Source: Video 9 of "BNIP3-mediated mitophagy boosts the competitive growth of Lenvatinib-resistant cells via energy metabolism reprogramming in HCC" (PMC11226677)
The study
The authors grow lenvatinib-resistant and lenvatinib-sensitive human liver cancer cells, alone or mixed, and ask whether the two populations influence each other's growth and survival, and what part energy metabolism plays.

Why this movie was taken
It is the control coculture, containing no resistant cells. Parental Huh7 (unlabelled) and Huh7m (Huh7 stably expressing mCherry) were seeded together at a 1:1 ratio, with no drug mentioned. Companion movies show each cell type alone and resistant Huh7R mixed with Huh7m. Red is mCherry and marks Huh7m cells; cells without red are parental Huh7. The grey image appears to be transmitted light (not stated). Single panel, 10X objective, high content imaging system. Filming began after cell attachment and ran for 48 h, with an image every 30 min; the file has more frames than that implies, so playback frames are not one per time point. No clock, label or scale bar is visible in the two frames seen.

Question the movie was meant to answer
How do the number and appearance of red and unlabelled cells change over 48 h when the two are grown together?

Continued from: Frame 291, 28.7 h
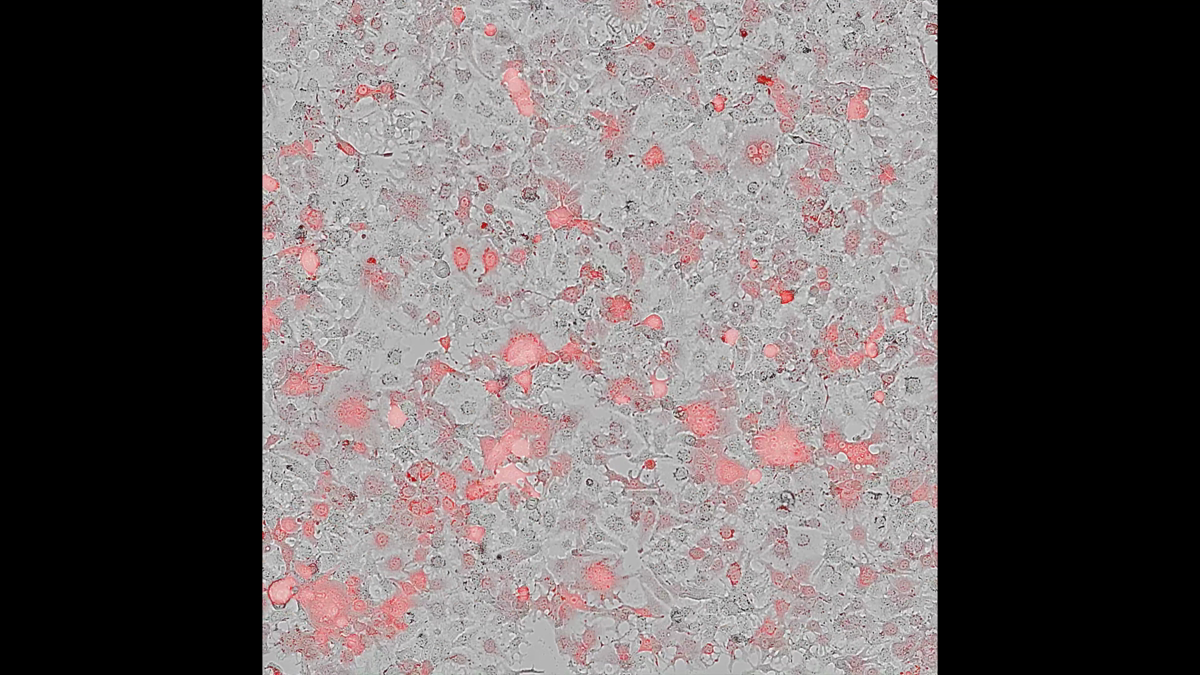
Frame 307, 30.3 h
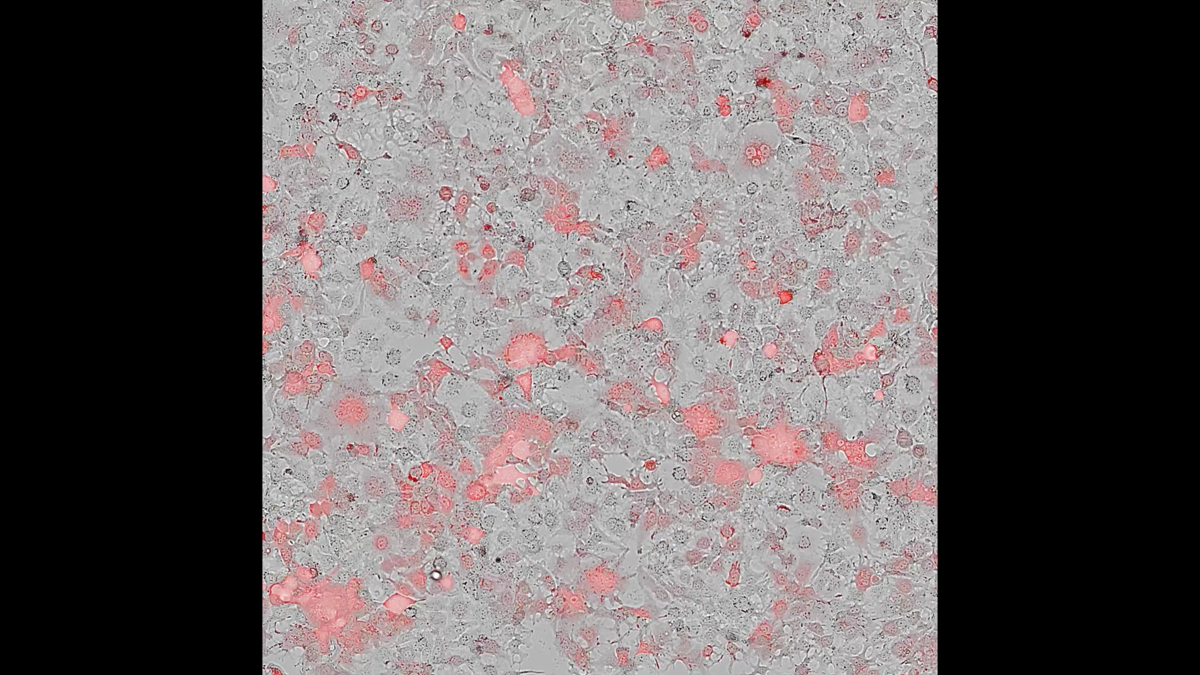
Two neighbouring Huh7m cells divide almost in step, which probably marks them as sisters that inherited similar cell-cycle timing. They are matching ovals with visible nuclei through 29.2 h; by 29.5 h they look smoother and brighter, as expected when cells round and the nuclear envelope breaks down. By 29.8 h they have become four bodies, and by 30.3 h the four daughters are beginning to flatten. Shared local cues or chance could also align two divisions.

Parental Huh7 is probably cycling beside them: an unlabelled sphere next to this pair appears to become two bodies by 29.0 h and is no longer round by 29.5 h, while other unlabelled cells nearby round at 30.3 h.

The large rounded Huh7m cell at the lower left breaks into several lobes at 29.8 h, perhaps a multipolar polyploid division, though blebbing is possible. A neighbour contracts by 30.3 h. An unlabelled sphere at the lower right is present at only one time point and gone by 29.0 h, so it was probably a floating cell passing over the layer rather than one lost from it. Neither population clearly gains.

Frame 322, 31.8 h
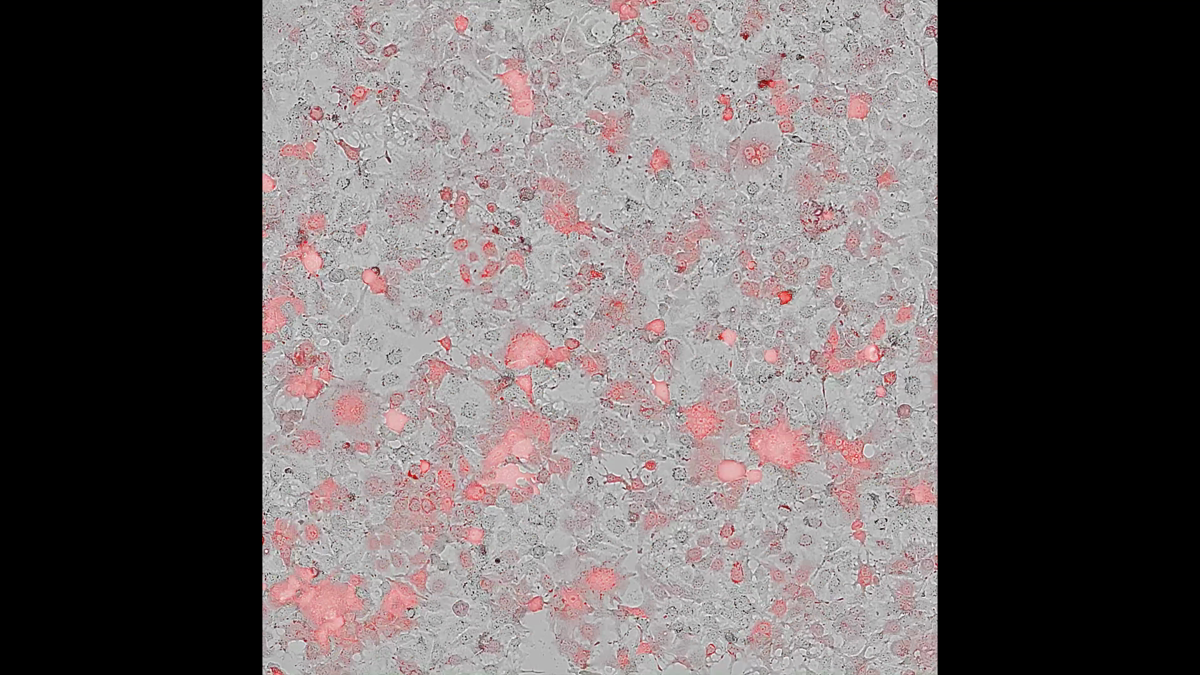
Huh7m cells of very different size are passing through mitosis side by side. The contracted neighbour of the large lobed cell at the lower left bulges into lobes by 30.8 h and flattens by 31.8 h. Its contraction was therefore probably mitotic rounding, although separate daughters cannot be resolved. An ordinary-sized Huh7m cell above it loses its visible nucleus, is a touching pair by 31.3 h and has pale, flattened daughters by 31.8 h. mCherry dims as these daughters thin, so this is not loss of label. On the right, a teardrop-shaped Huh7m cell becomes two small bodies by 31.8 h.

Right of the central gap, a large granular Huh7m cell balls up only after 31.5 h, probably another polyploid cell entering mitosis. Parental Huh7 probably divides too: dark unlabelled clusters near the centre at 31.3–31.5 h are no longer conspicuous by 31.8 h, fitting daughters respreading.

A ragged Huh7m cell at the upper right condenses around a bright core with dark fragments, probably dying. Neither population clearly gains.

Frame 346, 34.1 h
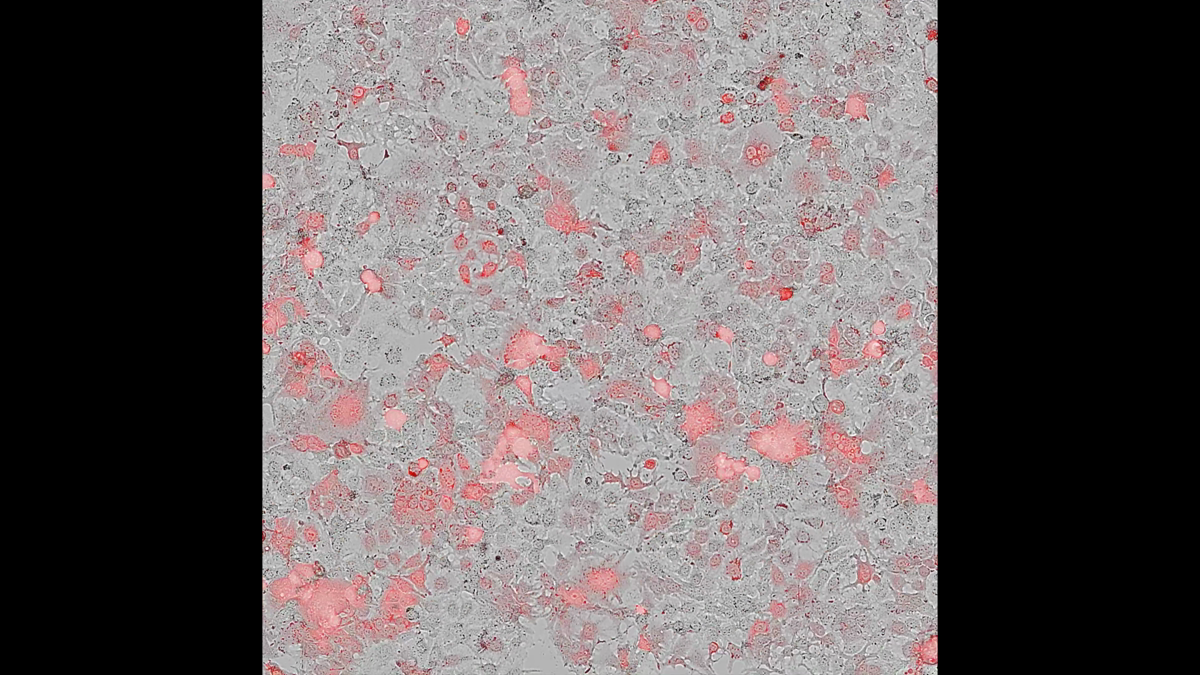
Parental Huh7 and Huh7m continue to divide side by side. An unlabelled cell at the lower left is a dark sphere at 32.2 h, appears as two adjoining bodies at 32.6 h and is no longer round by 33.0 h, fitting cytokinesis and respreading. A little above it, an Huh7m pair is visible at 33.0 h but not at 33.4 h, probably because the daughters flattened and their mCherry signal thinned.

The large Huh7m cell that balled up right of the central gap stays round until 33.4 h, then becomes a cluster of lobes by 33.7 h. Nearly two hours of rounding followed by abrupt lobing fits delayed polyploid mitosis with multipolar furrowing, although blebbing could look similar.

Another large Huh7m cell, with several visible nuclei, pulls in its blurred margins and shows stronger mCherry by 33.7 h. Actomyosin contraction probably thickens it; this could precede mitotic rounding, but it remains attached. Neither population clearly gains.

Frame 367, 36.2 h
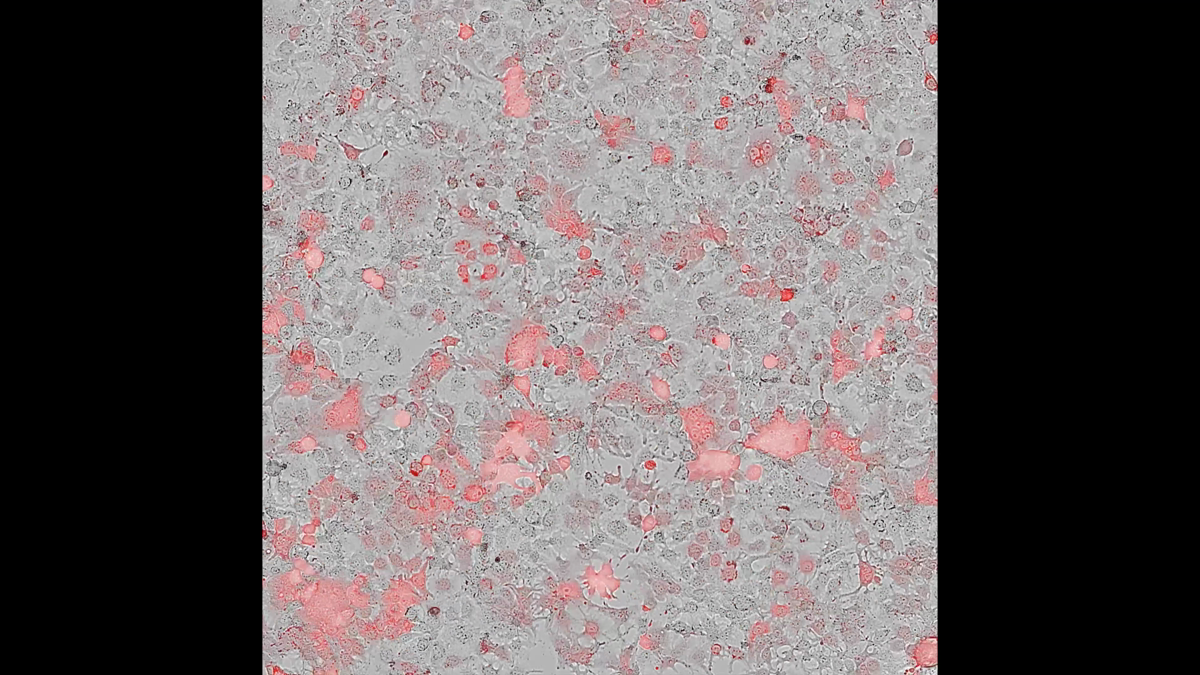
Large Huh7m cells appear to start cleavage but not always finish it. Right of the central gap, the lobed cell from the last note merges into a flattening mass by 34.4 h and, apart from a round neighbour, becomes one broad, smooth-edged cell by 36.2 h. Furrow regression after multipolar mitosis would explain this and make another multinucleate giant, though tightly packed daughters or resolving blebs remain possible. Another large, flat Huh7m cell at the lower centre rounds between 34.8 and 35.2 h, held by retraction fibres, and is deeply lobed by 36.2 h, suggesting attempted multipolar cleavage.

Parental Huh7 divides faster: an unlabelled sphere seen at 34.8 h is a stacked pair by 35.2 h and is no longer conspicuous by 35.8 h, fitting daughters respreading. One Huh7m pair near the left edge stays round for two hours, so small size does not guarantee quick reattachment. Neither population clearly gains.

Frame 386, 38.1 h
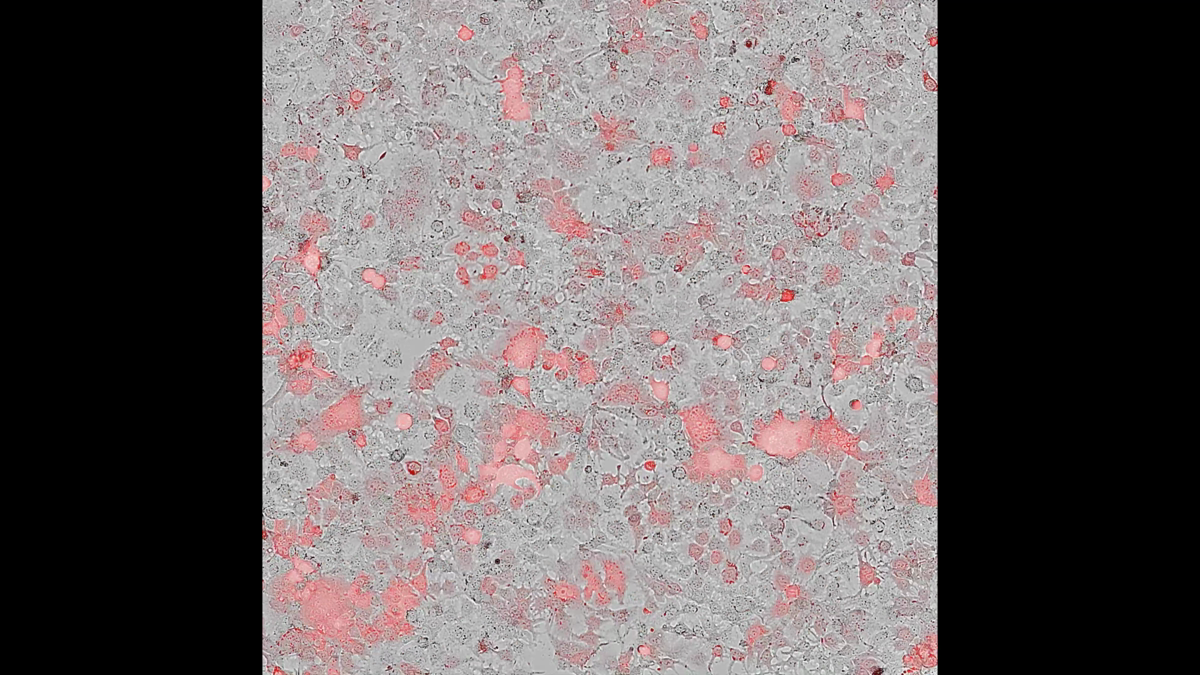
A large Huh7m cell at the lower centre now appears to complete a multipolar division, so attempted cleavage does not always end by making another giant. Its deep lobes soften and flatten at 36.8 h, clefts open at 37.2 h, and by 38.1 h it is several spreading bodies around a clear gap. Extra centrosomes would explain cleavage along more than one plane; such daughters often inherit unequal chromosome sets, though thin bridges could still join them here.

Another large Huh7m cell, in the lower right corner, turns from a smooth oval into a cluster of lobes by 37.2 h, which could be multipolar cleavage or blebbing. Right of the central gap, a large spread Huh7m cell pulls in, leaving a spiky margin and thicker, brighter body, probably entering mitosis.

Ordinary Huh7m cells still divide: a sphere near the right edge has flattened into a short row. An unlabelled cell rounds by 37.2 h, left of centre, but has not divided. Neither population clearly gains.

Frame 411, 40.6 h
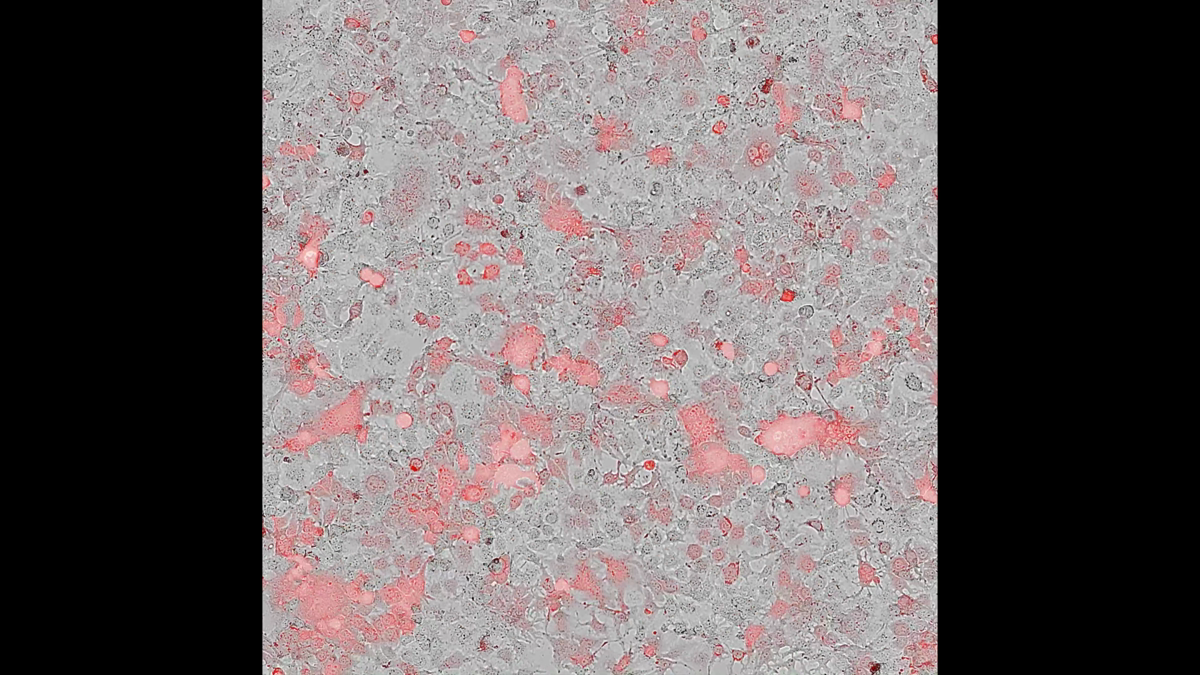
Mitotic progress now separates large Huh7m cells that look alike when contracted. The lobed cell in the lower right corner flattens by 38.9 h into pale, granular cytoplasm, so its lobes fit cleavage or slippage better than death, although daughters cannot be counted. The lower-centre group respreads too, consistent with live products of multipolar mitosis. By contrast, the large spiky cell right of the central gap stays attached for 2.5 h, smoothing its margin, with a nucleus-like ring visible by 40.6 h. My earlier reading that it was probably entering mitosis is weakened; interphase actomyosin contraction is likelier.

A smaller Huh7m cell on the right, flat at 39.8 h, is a bright sphere by 40.2 h, fitting mitotic entry. Parental Huh7 is probably cycling too: a dark unlabelled sphere at 39.4 h looks two-lobed at 39.8 h, then loses its roundness. However, several Huh7m spheres and one touching pair stay round throughout, suggesting arrest or poor adhesion in some. Neither population clearly gains.

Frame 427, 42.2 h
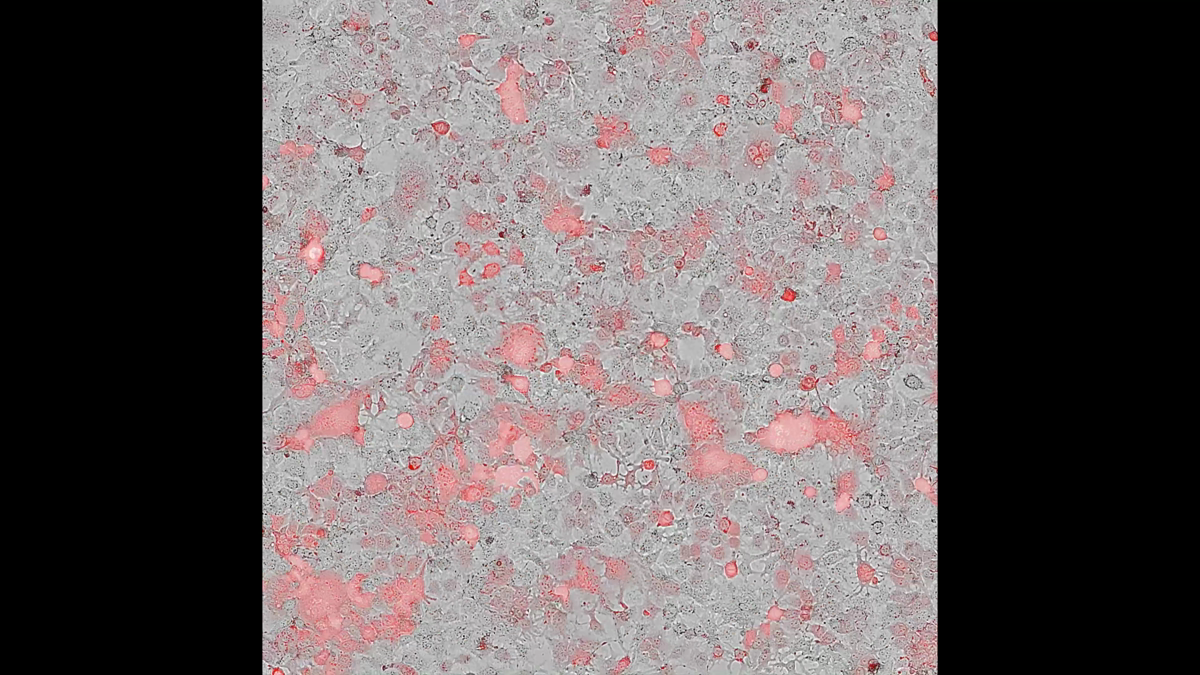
Ordinary-sized Huh7m cells are still moving quickly through mitosis even though the culture is now crowded. Below the large central-right pair, a flat Huh7m cell rounds by 40.9 h and has given way to paler, flatter bodies by 41.4 h, probably daughters respreading. A neighbour follows the same course, a sphere at 41.7 h and no longer round at 42.2 h, while two more are newly round at 42.2 h. Nutrient limitation or contact has therefore not halted cycling.

Parental Huh7 cells also round by 41.7 h, one beside the central thin-stalked Huh7m cells, but neither clear cleavage nor respreading follows yet. At the lower left, a large, weakly fluorescent Huh7m cell has been rounded since 40.9 h, fitting slow mitosis.

The giant contracted Huh7m cell on the right becomes more compact and its nucleus-like ring less distinct, which reopens late mitotic entry, though thickness could hide the nucleus. A Huh7m cell with a dark inclusion abruptly pales at 41.4 h, through flattening or lysis. Neither population clearly gains.

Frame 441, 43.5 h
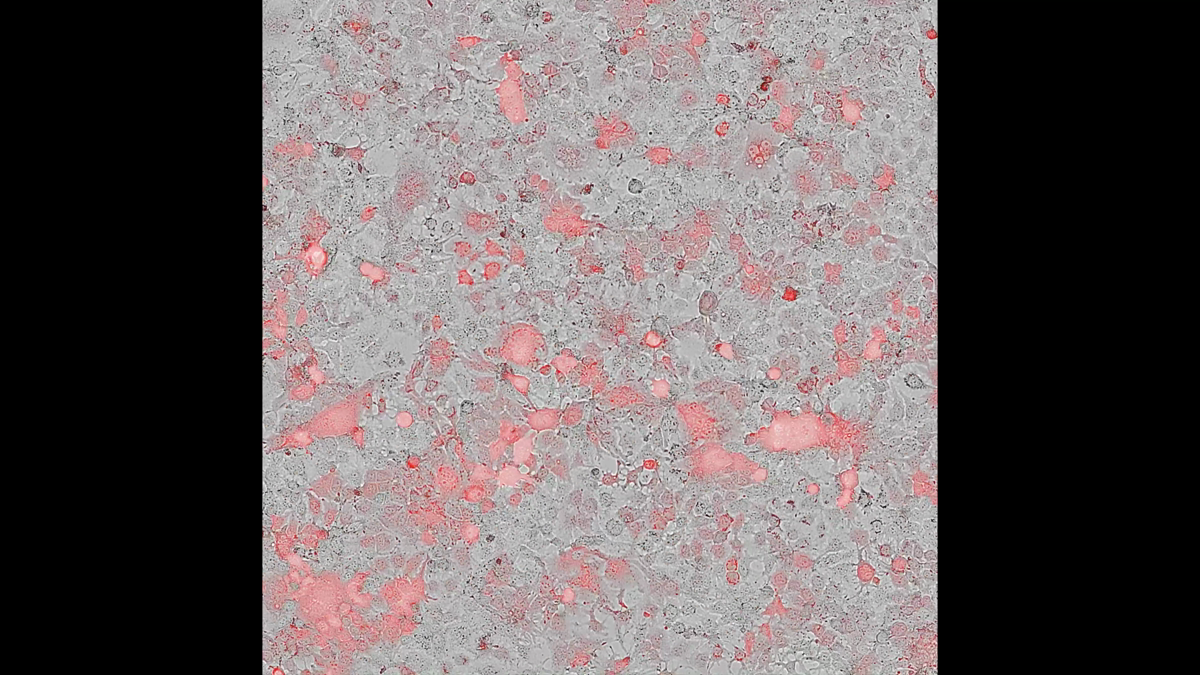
Ordinary Huh7m cells complete two cleavages with different respreading times. Of the two below the large central-right pair that had just rounded, the lower is split into a stacked pair by 42.7 h; its daughters stay compact to 43.5 h, paling as they probably begin to flatten. The upper has already become lobed and flat by 42.7 h. At the lower left, the weakly fluorescent large cell is replaced by pale, flat cells by 43.5 h, supporting slow but productive mitosis.

New rounding continues: a large, granular cell right of centre, flat at 42.2 h, becomes a dark oval by 42.7 h, plausibly in polyploid mitosis, its mCherry too faint to assign it confidently. An unlabelled sphere appears above centre by 43.3 h.

The rounded parental cell beside the thin-stalked Huh7m cells shrinks to a small dark body by 42.9 h, so death now looks likelier than mitosis there. The giant on the right stays contracted and attached. Neither population clearly gains.

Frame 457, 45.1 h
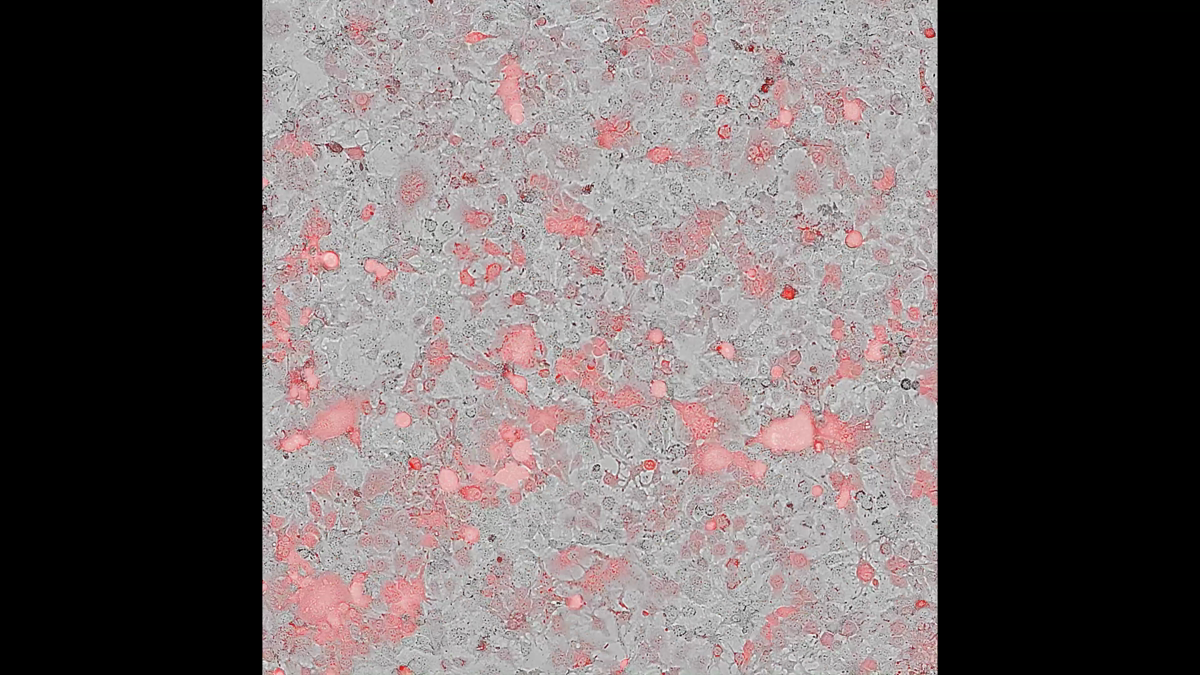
Large Huh7m cells are contracting for two different reasons. Left of the lower centre, one stays flat and granular until 44.3 h, then becomes a smooth oval by 44.6 h and remains undivided, fitting mitotic entry. Above and to its right, an angular Huh7m cell pulls in on thin processes by 43.8 h but has respread as one pale body by 44.6 h, without visible cleavage; transient actomyosin contraction is likelier there.

The large, dark oval right of centre is gone by 45.1 h, with flatter cells in its place, so its rounding probably ended in cleavage or slippage, though detachment is possible. The stacked Huh7m pair at the lower right is inconspicuous by 44.3 h, supporting daughter respreading. Another Huh7m cell on the right rounds by 44.3 h.

Near the right edge, an unlabelled oval compacts into a dark sphere by 44.3 h, then shows two unequal bodies at 45.1 h, from asymmetric cleavage or death. Neither population clearly gains.

